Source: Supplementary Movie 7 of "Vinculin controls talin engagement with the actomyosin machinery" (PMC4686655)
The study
The authors put normal or mutated talin into mouse kidney collecting duct cells lacking talin1 and talin2 (TKO cells), to ask how talin's actin- and vinculin-binding regions affect focal adhesions, the sites where cells attach to the matrix.

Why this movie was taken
It compares talin turnover by fluorescence loss after photoactivation (FLAP). Talin carries photoactivatable GFP (grey), which is switched on in a chosen region by a 405-nm laser pulse; later signal reports activated talin still present. Cells are on fibronectin-coated glass, imaged by spinning disk confocal. Four panels: left, full-length talin (TalinFL); right, full-length talin with point mutations reducing actin binding at its central site (TalinFLABS2mut); top, without added active vinculin; bottom, with constitutively active vinculin (VinT12). The coloured inset in each panel is a fluorescence intensity plot. The movie opens with "Pre-activated"; images are then 10 s apart for 5 min (clock at top left). Scale bar 5 µm.

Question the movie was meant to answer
How does the photoactivated talin signal in focal adhesions change over time, and does this differ between the four conditions?

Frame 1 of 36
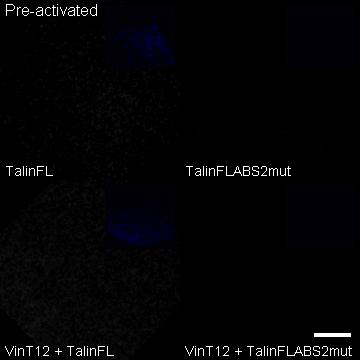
Talin is the adaptor that couples integrins, which grip the fibronectin outside, to the contractile actin cytoskeleton inside. Its head binds the integrin tail, while its rod carries two actin-binding sites, the central ABS2 and the C-terminal ABS3 (PMC10733299), and cryptic vinculin-binding sites that open under tension. Vinculin adds further actin links; VinT12 lacks the usual head-tail autoinhibition, so it can bind talin and actin constitutively, and in other work vinculin lowers the mobility of talin and integrins in adhesions (PMC3580286). Because these kidney cells lack endogenous talin1 and talin2, their adhesions should depend on the introduced version, either full-length or weakened in actin binding at ABS2. Activating a local pool of talin and following its loss will show how long molecules stay bound before leaving for the cytoplasm, and whether actin engagement through ABS2 matters for that, with or without active vinculin.

At present the talin is still dark: its photoactivatable GFP has not been switched on, so no adhesions stand out in any panel. The two TalinFL cells give only faint diffuse background, and the two ABS2-mutant panels are essentially black. This says nothing about whether adhesions exist or how much talin they hold; it sets the baseline, so nearly all later signal should come from the activated pool.

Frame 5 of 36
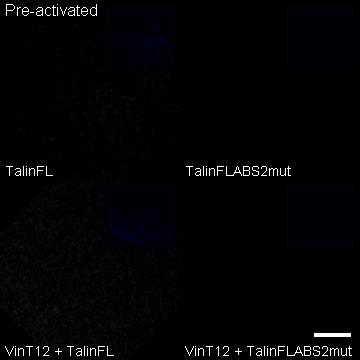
The talin in all four cells is still in its unactivated, dark state, and no adhesions have appeared in any condition. The only change is that the weak diffuse haze over the two TalinFL cells, and the matching signal in their intensity plots, has dimmed slightly, while both ABS2-mutant panels remain black. This should not be read as talin leaving adhesions, because no labelled pool exists yet to follow. The haze is spread across the cell rather than concentrated in adhesion-like streaks, so it is more likely autofluorescence, or a trace of spontaneously converted GFP, being bleached by the imaging light; video compression of such dark frames could also account for it.

The useful point is that imaging alone is not visibly switching talin on. A later rise in signal can therefore be credited to the 405-nm pulse, and the baseline beneath it is close to zero.

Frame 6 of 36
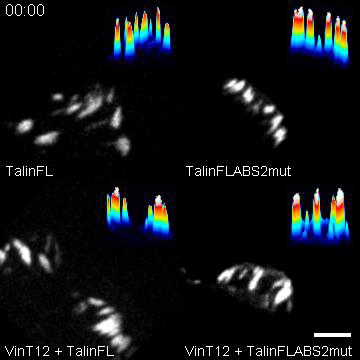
The 405-nm pulse has now switched on talin's photoactivatable GFP, revealing adhesions in all four cells. They did not assemble in this interval: the talin was already there, dark. The signal sits mainly in discrete, elongated plaques a few micrometres or less in length, so most of what remains visible is held in adhesions; unbound talin activated by the same pulse has probably diffused away already. The fainter haze between plaques, clearest in the VinT12 + ABS2-mutant cell, may be unbound talin or small adhesions.

ABS2-mutant talin also occupies adhesions, with or without VinT12, so full actin binding at ABS2 is not needed for talin to get there. Integrin binding by the head and the rod's other actin site probably suffice.

Peak heights are not a measure of talin abundance, because activation and expression can differ between cells. What counts is each cell's decline from this starting point, though the white-topped peaks may be near display saturation and could mask early loss.

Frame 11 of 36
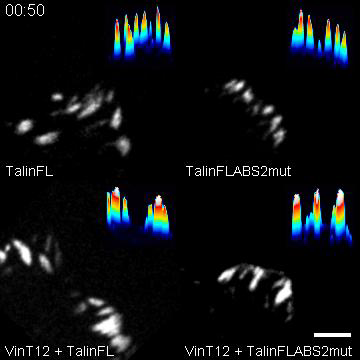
ABS2-mutant talin is already leaving adhesions faster than full-length talin when no active vinculin is present. Over 50 s its plaques lose roughly 30-40% of their signal while staying in place, so molecules are exchanging rather than whole adhesions disassembling. Most TalinFL plaques lose 20% or less, and one small plaque gains slightly, perhaps by capturing talin released nearby. Bleaching would lower all four signals, so under matched imaging it cannot explain this gap. Weaker actin engagement at ABS2 probably leaves talin with fewer simultaneous bonds, making complete release more likely.

With VinT12, TalinFL shows no clear loss. The mutant is slowed but not fully held: where its large plaques are bright but not saturated they lose about 13%, and a side arm of the largest plaque dims strongly, while saturated cores may hide more. VinT12 probably bridges mutant talin to actin, partly substituting for the weakened site. The haze between its plaques thins, much of it within the first 20 s, so a loosely held or unbound pool was still clearing. Meanwhile a small adhesion just beyond the largest plaque, dark at activation, fills with labelled talin within about 40 s. Released mutant talin is probably rebinding just outside the activated region.

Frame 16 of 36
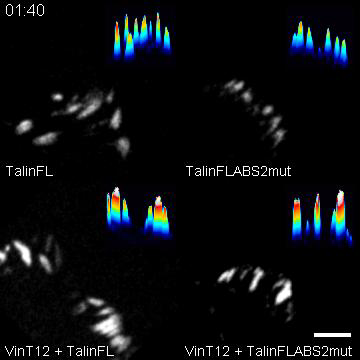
TalinFL is now also visibly leaving adhesions without active vinculin: most of its peaks fall by about 5-20% and the faint streaks between plaques fade, although one small plaque holds its level. ABS2-mutant talin still leaves faster, losing about a quarter to a third of what remained, and its weakest peak has almost gone. The plaques of both largely keep their positions and outlines, so exchange of individual molecules remains the better explanation.

VinT12 holds TalinFL most firmly. Even its peaks below saturation drop by less than about 10%, so that stability is not just a display artefact, and with matched imaging it means bleaching contributes little to the losses elsewhere. VinT12 may keep talin in place by adding actin links, so that one broken bond rarely frees the molecule.

With VinT12, the ABS2 mutant leaks from its main plaques too. Bright parts that are not saturated lose about 15-17% in this interval, close to the pace of TalinFL alone, so VinT12 offsets the mutation only partly. Talin in the thin band between plaques clears, mostly early in the interval; it may be weakly anchored or held in small adhesions turning over. Meanwhile the newly labelled adhesion beyond the largest plaque keeps its signal, and fainter spots strengthen farther from the activated plaques, consistent with released talin being recaptured.

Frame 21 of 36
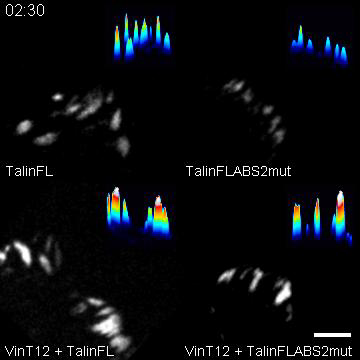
Weakening ABS2 continues to shorten talin's stay in adhesions. Without active vinculin, most mutant-talin peaks drop by another 30-40% of what remained, and the weakest is nearly gone. Most TalinFL peaks lose about 5-20%, while one small plaque loses nothing. The mutant's loss is gradual over tens of seconds, much slower than free diffusion out of a plaque this small, so its pace is probably set by talin unbinding, perhaps with some rebinding. One mutant peak holds up better than its neighbours, falling by only about 15%, suggesting that retention also depends on the individual adhesion, perhaps through local tension or available partners.

With VinT12, TalinFL remains almost unchanged, consistent with very long-lived binding. The mutant keeps leaking from its large plaques: peaks that are no longer saturated shrink by about 10-20%, as much as TalinFL without VinT12, and the arm of the largest plaque dims beside a still-saturated core. The rescue is therefore incomplete. VinT12 probably supplies alternative actin links, but these do not fully replace direct binding through ABS2.

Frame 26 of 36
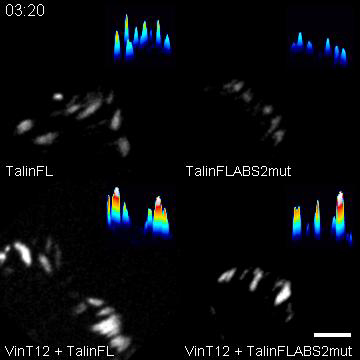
Without active vinculin, both talins keep leaving adhesions, but the mutant's loss has become uneven. Its tallest remaining peak falls by roughly a quarter, while several neighbours drop only slightly. Those weaker plaques had already lost much of their activated talin, so the slowing is probably the tail of exchange, with longer-bound or rebinding molecules left behind. TalinFL now falls noticeably at several peaks, while at least one barely changes. Over this interval its proportional loss overlaps the mutant's, so the ABS2 effect shows best in the mutant's earlier, larger decline. Plaques of both remain in place, again favouring molecular exchange over disassembly.

With VinT12, TalinFL also begins a visible slow leak, its unsaturated peaks falling by about 4-15%. The mutant's measurable main peaks drop little in this interval, although the largest plaque is still saturated and may hide loss. Outside that saturated core, mutant plaques now retain about as large a share of their starting signal as TalinFL does without VinT12. Active vinculin thus brings the mutant nearer to normal retention, probably through added actin links, rather than fixing it in place.

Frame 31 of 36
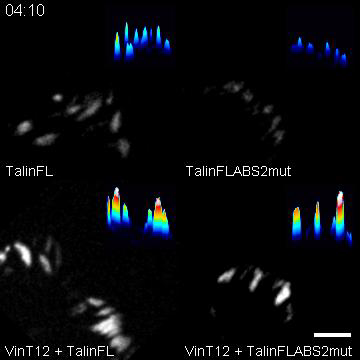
Without active vinculin, activated talin keeps draining from adhesions that stay in place. Nearly all of the ABS2 mutant's remaining peaks fall, gradually across the 50 s, and its plaques are now faint. The uneven slowing I noted last time therefore did not settle into a plateau, so the remaining mutant talin is probably still exchanging rather than permanently held. Most TalinFL peaks also drop. The small plaque that had held its talin since activation now loses about a quarter, so its long retention was not permanent binding, while another plaque barely changes. The proportional losses of the two talins again overlap, but TalinFL still retains more of its starting signal.

With VinT12, TalinFL loses only a few per cent, and the mutant's main peaks now hold almost steady too. What the mutant still clearly loses comes from a small adhesion between the large plaques, which roughly halves. The dim arm of the largest plaque stays steady, and so does the adhesion beyond it that filled with released talin. Low signal alone therefore does not predict rapid loss; local actin and vinculin links may differ between adhesions, and the saturated core could conceal some loss.

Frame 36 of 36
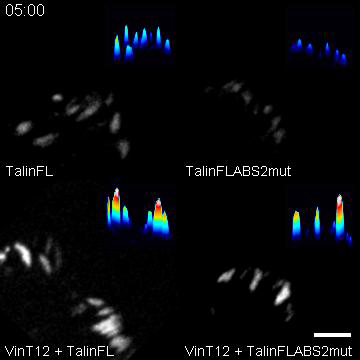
VinT12 slows the ABS2 mutant's release but does not stop it. Over the final 50 s its main peaks slip again, by roughly 10-20%, and the largest plaque finally drops out of saturation over much of its core. The near-steady level I noted last time was therefore a lull rather than a plateau. VinT12 + TalinFL loses about 3-10%, which limits how much of this leak bleaching could explain if imaging was matched.

Without active vinculin, TalinFL loses a little more from several plaques. The mutant falls only slightly, probably because little activated talin is left to lose.

After 5 min, VinT12 + TalinFL retains most, about 70-75% at peaks that were never saturated, and the mutant alone retains least, about a quarter. TalinFL and VinT12 + mutant lie between them and are hard to separate: TalinFL peaks keep about 40-70%, and the mutant's smaller main plaques with VinT12 about 60%, a figure raised by their saturated start. Plaques persist in all four cells, supporting molecular exchange. The simplest reading is that direct actin binding through ABS2 and vinculin-supplied actin links both prolong talin's stay, so active vinculin brings the weakened mutant back to about TalinFL's level, but not to that of TalinFL with VinT12. One cell per condition makes this illustrative, and the movie does not show actin itself.

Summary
Talin links integrins to actin, and FLAP follows how long activated molecules stay in adhesions. Before the 405-nm pulse, talin was dark. At 00:00 the pulse revealed talin already in discrete plaques in all four cells, so the ABS2 mutant still reaches adhesions. By 00:50 the mutant alone had lost roughly a third, while most TalinFL plaques had lost 20% or less. VinT12 held TalinFL with no clear loss over that time, and then it leaked slowly. With VinT12, mutant talin between the plaques cleared early, a small adhesion outside the activated region filled with released talin, and the main plaques leaked at about the pace of TalinFL alone. At 05:00, by peak height, the mutant kept about a quarter of its starting signal, TalinFL about 40-70%, VinT12 + mutant about 60% outside its saturated largest plaque, and VinT12 + TalinFL about 70-75%. The plaques persisted, so molecules exchanged rather than whole adhesions disassembling. Probably each talin is held by several bonds: ABS2 and active vinculin both add actin links, so losing one bond less often frees the molecule.

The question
Activated talin leaves adhesions at different rates: the ABS2 mutant loses signal fastest and VinT12 + TalinFL slowest. TalinFL and VinT12 + mutant lie between, and cannot be ranked securely because the latter starts saturated; compared at equal starting brightness below saturation, they end almost level (about 41% and 43%). In these cells, weakening ABS2 is therefore accompanied by a shorter stay, and active vinculin restores the mutant to roughly the TalinFL level, but not to that of TalinFL with VinT12. Frames 6 and 16 show the early separation; frames 26 and 36 show the late losses. The answer is only partial in general. There is one cell per condition, and TalinFL varies: in the study's Movie 6 it keeps about 40% by the same measure, as here, but in Movie 9 only 15-20%, close to the mutant alone here. Two other comparisons point the same way: Movie 9 repeats the strong hold of VinT12 on TalinFL, and Movie 8 shows faster loss when the ABS2 mutations are added to talin lacking R2R3. Bleaching is not measured separately, though VinT12 + TalinFL suggests it takes no more than about 30% if imaging was matched. The movie does not show actin, so the mechanism remains inferred.

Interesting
1. In the VinT12 + mutant cell, an adhesion just beyond the largest plaque is dark at 00:00, fills within about 40 s and stays labelled; fainter spots appear elsewhere in both mutant cells. Neighbouring adhesions are probably recapturing released talin. Confidence is moderate for the first and low for the faint spots. Test: activate one adhesion and track neighbours marked with paxillin in a second channel.

2. With VinT12, dim streaks of TalinFL keep about 70-95% for 5 min, whereas a small mutant adhesion between the large plaques falls to about 15%. Some weak adhesions may need ABS2 even when vinculin is active, but the dim adhesion that recaptured mutant talin persists, so this is not a general rule. Confidence is low. Test: measure loss against adhesion size and VinT12 level across many cells.

3. In the TalinFL cell several plaques shift gradually by about 0.3-0.6 µm, mostly in a similar direction, while one small plaque moves about 0.1 µm. Uniform stage drift does not explain that spread; plaques may slide, or lose talin from one end. Confidence is low. Test: image a stable adhesion marker alongside, with and without myosin inhibition.

